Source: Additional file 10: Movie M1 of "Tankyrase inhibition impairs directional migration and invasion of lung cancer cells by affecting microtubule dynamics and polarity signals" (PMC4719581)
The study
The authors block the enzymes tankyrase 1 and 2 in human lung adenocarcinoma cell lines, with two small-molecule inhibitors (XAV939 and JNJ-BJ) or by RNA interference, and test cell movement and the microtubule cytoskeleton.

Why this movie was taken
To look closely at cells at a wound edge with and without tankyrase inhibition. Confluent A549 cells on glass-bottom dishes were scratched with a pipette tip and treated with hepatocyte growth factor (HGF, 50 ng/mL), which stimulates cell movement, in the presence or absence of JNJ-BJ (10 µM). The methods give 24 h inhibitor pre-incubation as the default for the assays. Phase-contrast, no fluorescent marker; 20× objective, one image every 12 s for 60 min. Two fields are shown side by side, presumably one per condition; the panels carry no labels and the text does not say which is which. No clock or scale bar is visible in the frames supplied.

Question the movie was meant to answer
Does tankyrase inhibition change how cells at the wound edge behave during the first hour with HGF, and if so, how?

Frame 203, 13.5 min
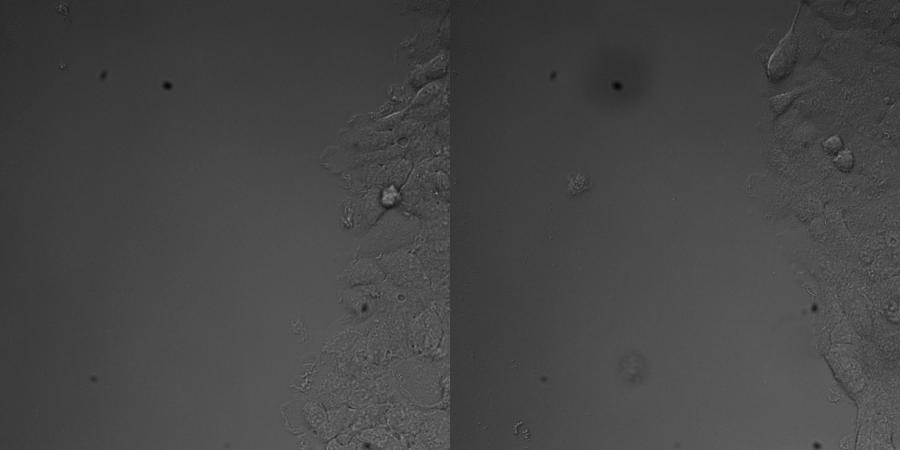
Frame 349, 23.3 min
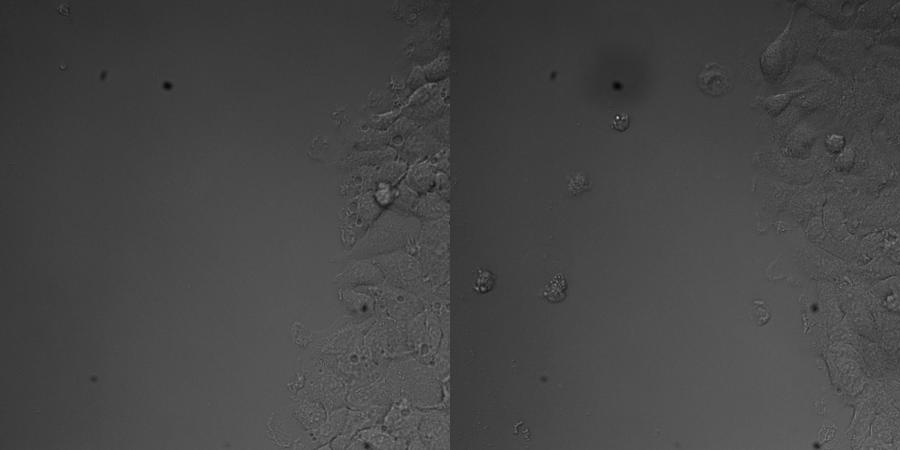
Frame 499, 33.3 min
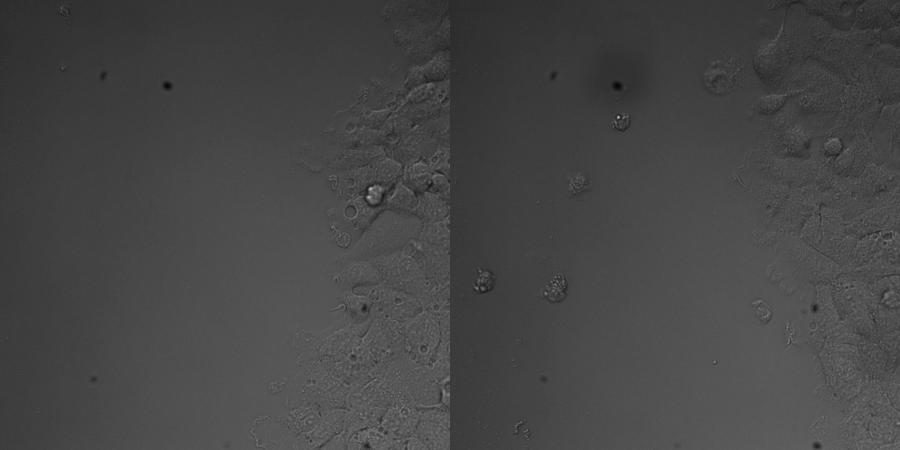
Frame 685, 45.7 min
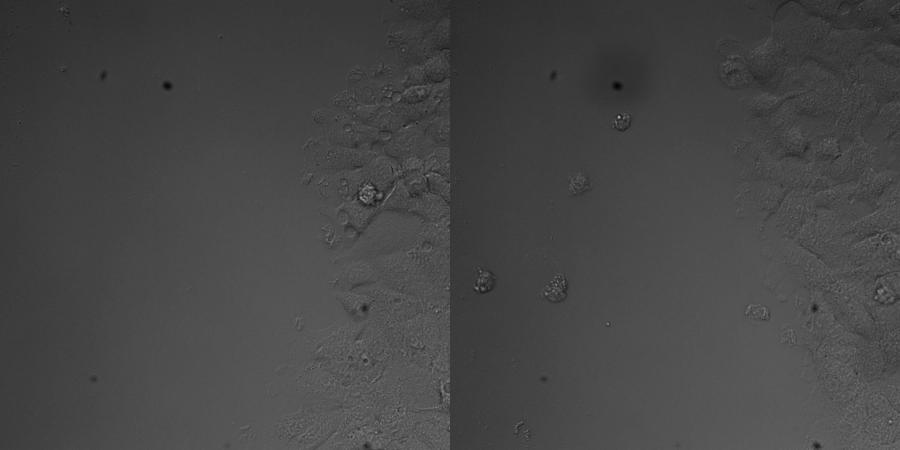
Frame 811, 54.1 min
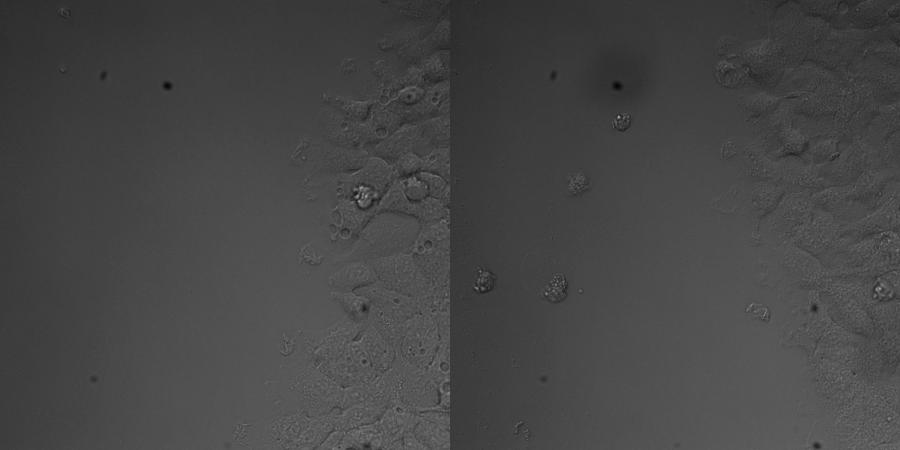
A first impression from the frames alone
A single ruffle patch moves out, stops in place and alternates between ring-like and fork-like shapes for over 15 min. Seen: a folded patch emerges beside the border at about 21-22 min and moves out by about one rounded-cell diameter until about 32 min. It then stays within a small fraction of a diameter until about 48-50 min. Its outline keeps changing: narrow or forked at 33-34 min, rounded at 36, forked at 38-39, rounded at 41-43, a loop at 44.6, then it shrinks and disappears as the sheet arrives. Ordinary edge ruffles sweep backward and vanish, so a patch that stays put and re-forms suggests a fixed site of repeated Arp2/3 assembly. It could be a recurrent circular ruffle or a poorly attached lamella tip folding over one last adhesion. The earlier notes describe frills here but not the long life, the arrest or the shape alternation. The sampling is too sparse to claim a period.

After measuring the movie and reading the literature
Edge ruffles step outward, then one fold stalls
At one spot in a drug-treated lung cancer cell sheet, what looked like a single membrane patch flipping between ring and fork shapes is better read as several inward-sweeping ruffles on an advancing thin margin, followed by one fold that stalls for about ten minutes and fades.

This is a reading of one patch in one field, with no marker for adhesion, actin or fluid uptake; mechanism is therefore untested. The first reader saw a folded patch leave the right-hand sheet, stop, and alternate between ring and fork shapes, and suggested a fixed site of repeated actin assembly.

The patch is real. It moves out about 18 px, one rounded-cell width, from 22 to 32 min, then has almost no net movement until 48 min, and it takes the listed shapes. Stage drift is about 1 px.

At full frame rate it is not one alternating patch. Before 36.4 min the kymograph shows separate bands that start progressively further out and sweep back toward the sheet. I counted about ten by eye. Automated detection found 6 bright bands at a lenient threshold, all 6 moving inward, but only one or none at stricter thresholds, and 1 of 2 dark bands inward. Inward motion dominates on 4 of 5 parallel axes before 32 min, with one reversed, and on 5 of 5 from 32 to 36.4 min. The arrest contains a break: contrast almost vanishes near 36 min, then a new structure appears about 13 px further out. The ring at 36 min closes one burst, and the fork at 37-39 min opens the next.

From 38 to 44 min the structure is stalled on 5 of 5 axes. Its pattern also changes more slowly: one-minute correlation is 0.54-0.60 after 38 min against 0.28-0.39 before, in all 3 contrast-matched bins. Turnover is intermediate at 37.5-40 and 43-46 min, and from 44 to 47 min the fold moves outward on 5 of 5 axes, so it is not just passively relaxing. A persisting, still active fold at the lamella tip fits best; poor attachment is inferred. A recurrent circular ruffle is less likely but not excluded.

I cannot show that this recurs. Automated inward sweep was clear in 2 of 11 lines in the DMSO panel and 0 of 10 in the JNJ-BJ panel, with lines that also miss this patch. A left-right difference in turnover was confounded.

The source paper shows the patch: Fig. 3a, JNJ-BJ at 30 min, one arrow, labelled a membrane projection. It says extensions subsided quickly with the inhibitor; this one is a single exception. It does not describe the stepping or the stall. Backward-creasing edge ruffles are standard, and stalled or recurring circular ruffles are published. What remains is a small, corrected example of known behaviour.

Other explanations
1. Recurrent circular dorsal ruffle at a fixed site, about 12%. For: ring stages at 36 and 41-43 min; net position nearly fixed; outward motion at 44-47 min could be a wave re-expanding; ring-shaped clear vesicles appear behind it from 29.5 min. Against: it lies at the free outer tip; the 36 min ring follows the sweep of the 32-33 min ruffles; no clear period in 16 min.

2. Several unrelated ruffles replacing one another throughout, about 8%. Fits 22-37 min; after 38 min the higher image-to-image correlation argues for one persisting fold, but the dips at 43-46 min allow some replacement.

3. Detached fragment rocking on the glass, about 3%. For: free debris passes here at 15-16 min and another piece sticks about 30 px away. Against: the patch grows from the margin, has faint links to the sheet, and changes pattern while stuck debris stays at 0.87 correlation.

4. Focus, drift or compression artefact, about 2%. Dot drift is about 1 px, and kymograph activity on blank glass is 0.24 against 0.5-2.2 on the sampled edge lines. Blocky compression still hides the thinnest lamella.

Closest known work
Nearest for the kind of behaviour: PMC11507850 (review, passages read): linear ruffles form at the edge, fold or crease backward, wave toward the cell centre, finish within about 1 min and keep cycling. Same as 22-36 min here; the fold of about 10 min differs.

Nearest for the stall: PMC4289068 (passages read): circular dorsal ruffles on fibroblasts reappear at one position, typically every 5-6 min, and some stall near the cell edge for several minutes, fluctuating about a fixed place. Differs in being dorsal waves, periodic, in fibroblasts.

PMC5902610 (passages read): RAB35-induced circular ruffles recur at one place about every 20 min or travel with a pseudopod; differs in cell and trigger.

PMC8355319 (passages read): adjacent ruffles collide to form macropinosomes in macrophages; only a lead for the vesicles here.

PMC8266394 (passages read): wound-edge ruffling, background only.

PMC4719581 (source, passages read): arrows this patch at one time point.

What is left as new: only the time course of this one patch, ruffles then a stalled fold, in an inhibitor-treated field.

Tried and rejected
First tracker locked onto the black dot; redone with dot, debris and sheet masked. Period in elongation: not found. Ten ruffles: a count by eye, not reproduced by automated band detection (6 bright at the lenient threshold). Claim that such ruffle series recur in both panels: withdrawn; automated sweep was clear in 2 of 11 DMSO lines and 0 of 10 JNJ-BJ lines, with a test that also misses the known patch. Passive relaxation of the fold: withdrawn, because it moves outward at 44-47 min. Left/right turnover difference: confounded, not claimed. Vesicles near x 813 from 29.5 min as fluid uptake from this ruffle: untestable without a tracer. Micrometres not used: the figure's stated 7 um bar looks about one rounded cell wide.

